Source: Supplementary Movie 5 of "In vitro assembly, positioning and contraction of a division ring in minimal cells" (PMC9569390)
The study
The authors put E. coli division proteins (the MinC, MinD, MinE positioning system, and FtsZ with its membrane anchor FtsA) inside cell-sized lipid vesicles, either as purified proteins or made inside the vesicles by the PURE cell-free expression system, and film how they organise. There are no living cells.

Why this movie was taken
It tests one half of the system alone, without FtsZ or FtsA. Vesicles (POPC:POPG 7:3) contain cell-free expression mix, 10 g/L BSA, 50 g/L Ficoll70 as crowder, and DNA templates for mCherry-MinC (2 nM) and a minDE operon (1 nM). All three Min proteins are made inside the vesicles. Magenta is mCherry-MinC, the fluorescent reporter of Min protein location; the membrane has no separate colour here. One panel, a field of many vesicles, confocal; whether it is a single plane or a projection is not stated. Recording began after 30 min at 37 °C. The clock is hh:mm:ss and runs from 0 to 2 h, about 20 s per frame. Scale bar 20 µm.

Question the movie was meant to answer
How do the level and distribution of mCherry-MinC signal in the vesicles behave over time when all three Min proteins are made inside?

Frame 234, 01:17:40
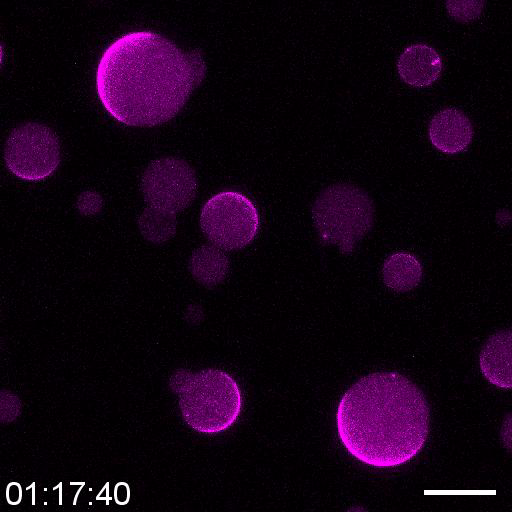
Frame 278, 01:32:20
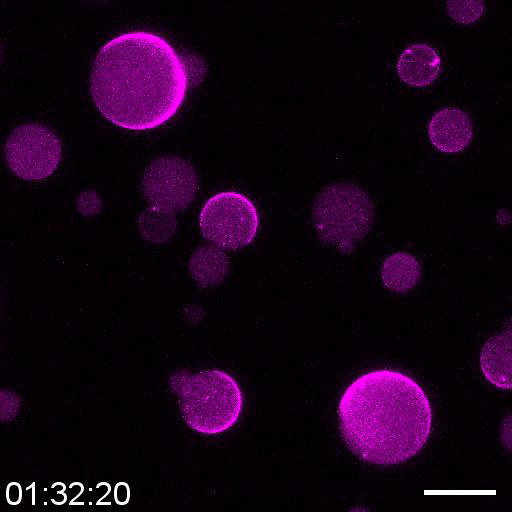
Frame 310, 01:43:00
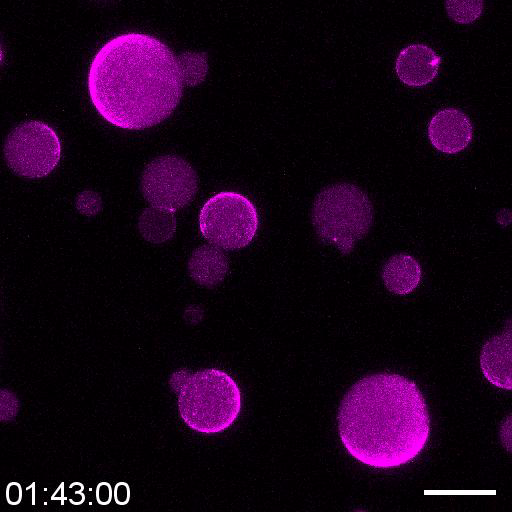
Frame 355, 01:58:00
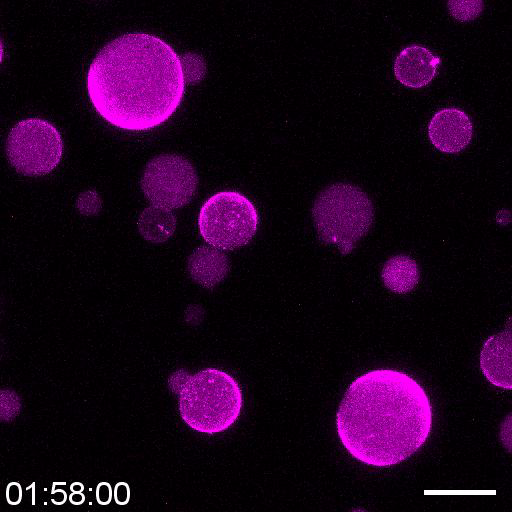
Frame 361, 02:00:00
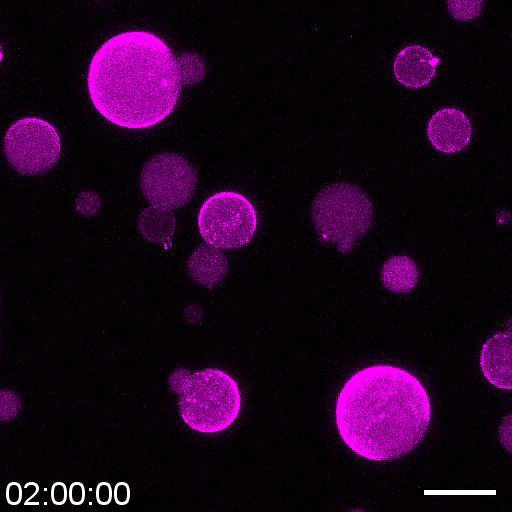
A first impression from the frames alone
Oscillators halt as two opposite MinC arcs, then restart. Seen: after about an hour of cycling, the upper-left vesicle holds arcs on two opposite sides at about 1:36:40-1:39:20 and 1:51:40-1:55:00 (frames 299 and 340), cycling again in between and afterwards. The lower-right vesicle enters a similar state from about 1:49. Its rim then nearly empties while the whole disc brightens (1:54:00-1:55:40), opposite arcs return on a new axis, and motion resumes near 1:59. Known: halted oscillations and reversals have been reported for cell-free expressed Min proteins in liposomes. Inference: one closed reactor that switches repeatedly between a bipolar standing state and motion points to bistability or excitability near a mode boundary. A one-way drift in MinE/MinD ratio would not by itself predict recovery. The bipolar state matters for division because it leaves a MinC-poor belt between two caps.

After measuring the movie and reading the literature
One vesicle's Min oscillation paused, then resumed
In one of seven measured synthetic vesicles, bacterial Min proteins that had been sweeping around the membrane twice held still for about three minutes as two opposite caps and then moved again, inside a period that the paper labels as a static pattern.

Two tests come first. The restart of the second vesicle did not pass, and the cause could not be tested: there is no z-stack, no faster film and no measurement of MinD or MinE.

Min proteins of E. coli chase each other across a membrane. Here they are made inside lipid vesicles, so their amounts rise during filming. The first reader claimed that the two largest vesicles stop as two opposite MinC arcs and then restart. I rebuilt the rim of both in every frame and repeated the test on seven vesicles.

One of seven, the upper-left, does what was claimed. It holds two caps in frames 291-299 and 336-346; both holds survive a stricter threshold and each is followed by motion. At fixed points the rim varies by 7-14% in holds and 25-34% while moving. A third brief hold appears under one setting, so the number two is not sacred. The lower-right vesicle forms a cleaner two-cap hold in 347-356 on a new axis. It moves in the last frames, but the film ends before my motion test can be met. Its rim does not nearly empty: mean signal falls about 13%, while contrast is lost and the disc brightens. Tumbling and release into the lumen are both possible.

A focal-plane trick is less likely because the field is printed as a 3D maximum projection, and a strobe effect because earlier periods were about 60-100 s against 20 s frames. Neither is fully excluded.

The paper shows most of this. Supplementary Fig. 6b plots these same vesicles and brackets the end of the upper-left one as 'Static pattern'; the notes list bipolar static as a mode, as do Supplementary Fig. 7a and Fig. 4c for mixtures with FtsZ. Restart is not mentioned in what I read. The nearest paper I opened, Godino 2019, reports halted and mode-switching Min oscillations in liposomes. What is left is the repeated exit from a two-cap state.

Against a wider claim: four vesicles settle into one-sided patterns without later motion, and vesicle B has short slow phases followed by motion at two of three thresholds, so I make no claim about size. None of three other movies gives a clear repeat.

My inference is a system drifting close to a boundary between moving and stationary patterns, as theory allows. Bistability and excitability are not shown. The modest result is that a stage labelled static was left again, twice, in one vesicle.

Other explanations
1. Simple one-way drift to a static end state, as the paper labels it (about 20%). For: holds appear only late; 4 of 7 vesicles (mid, low, smR, small2) settle into one-sided slow or static patterns with no later motion window. Against: upper-left moves for 36 frames between holds and about 14 after.
2. Pinning by the small attached vesicle (about 12% as main cause in upper-left). For: a low-signal gap lies near the contact in both holds, and upper-left is the only vesicle with repeated recovery. Against: lower-right also forms two caps and has no visible attached neighbour.
3. Focal-plane cut of a rotating ring or wave (about 10%). Against: the field is printed as a 3D max projection, where a ring should cross the disc; in UL holds the disc is flat and rises only at the rim. For: whether the movie file is projected, and its slice range, are not stated.
4. Sampling alias of a 20 s wave (about 3%). Against: measured UL periods before holds were 58-102 s and lengthened away from 20 s; both arcs are present in each hold frame.
For the lower-right bright-disc episode only: 3D tumbling of the axis, or release into the lumen; the disc is flat, not centre-peaked, in 345-346, so undecided.

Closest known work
Nearest: PMC6823393 (Godino 2019, opened at search-word passages): MinDE made in liposomes; some switch oscillation mode, show halted oscillations, or reverse direction. Same: spontaneous halting and switching in closed expressing vesicles. Left as new: a two-cap hold left again more than once, in 1 of 7 vesicles here; I did not see its movies or figures, which might contain it.
PMC9177070 (Takada 2022, opened): droplets; standing/travelling hysteresis and a stationary inhomogeneous region in theory. Differs: no spontaneous stop-and-go in the passages read.
PMC6667215 (Kohyama 2019, opened): pulsing to pole-to-pole to travelling; pole-to-pole near a stationary/rotating boundary in simulation.
Abstract only: PMC4923923, PMC1484588. The earlier report cited by the authors for static patterns after 2-4 h (their ref. 26) was not opened; a likely title was not found.

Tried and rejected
Rejected: duplicated frames; radius jumps in lower-right; alias; near-emptying of the rim; centre-peaked disc as proof of tumbling.
Went against me or changed on re-check: lower-right restart failed the motion test; a third brief upper-left hold appears at one threshold; the size idea (small vesicles freeze without restart) is weakened by vesicle B, which had two short one-sided slow phases (249-254, 259-264) followed by motion to 270 at thresholds 0.6 and 0.7 but none at 0.8. I therefore drop any size claim.
My first kymographs of the middle vesicle and late 'low' used wrong seed positions; both were redone in a check. In a check the upper-left track is wrong before about frame 272, so earlier frames rest on checks only. Movie 7 automatic counts were discarded for FtsZ contamination.

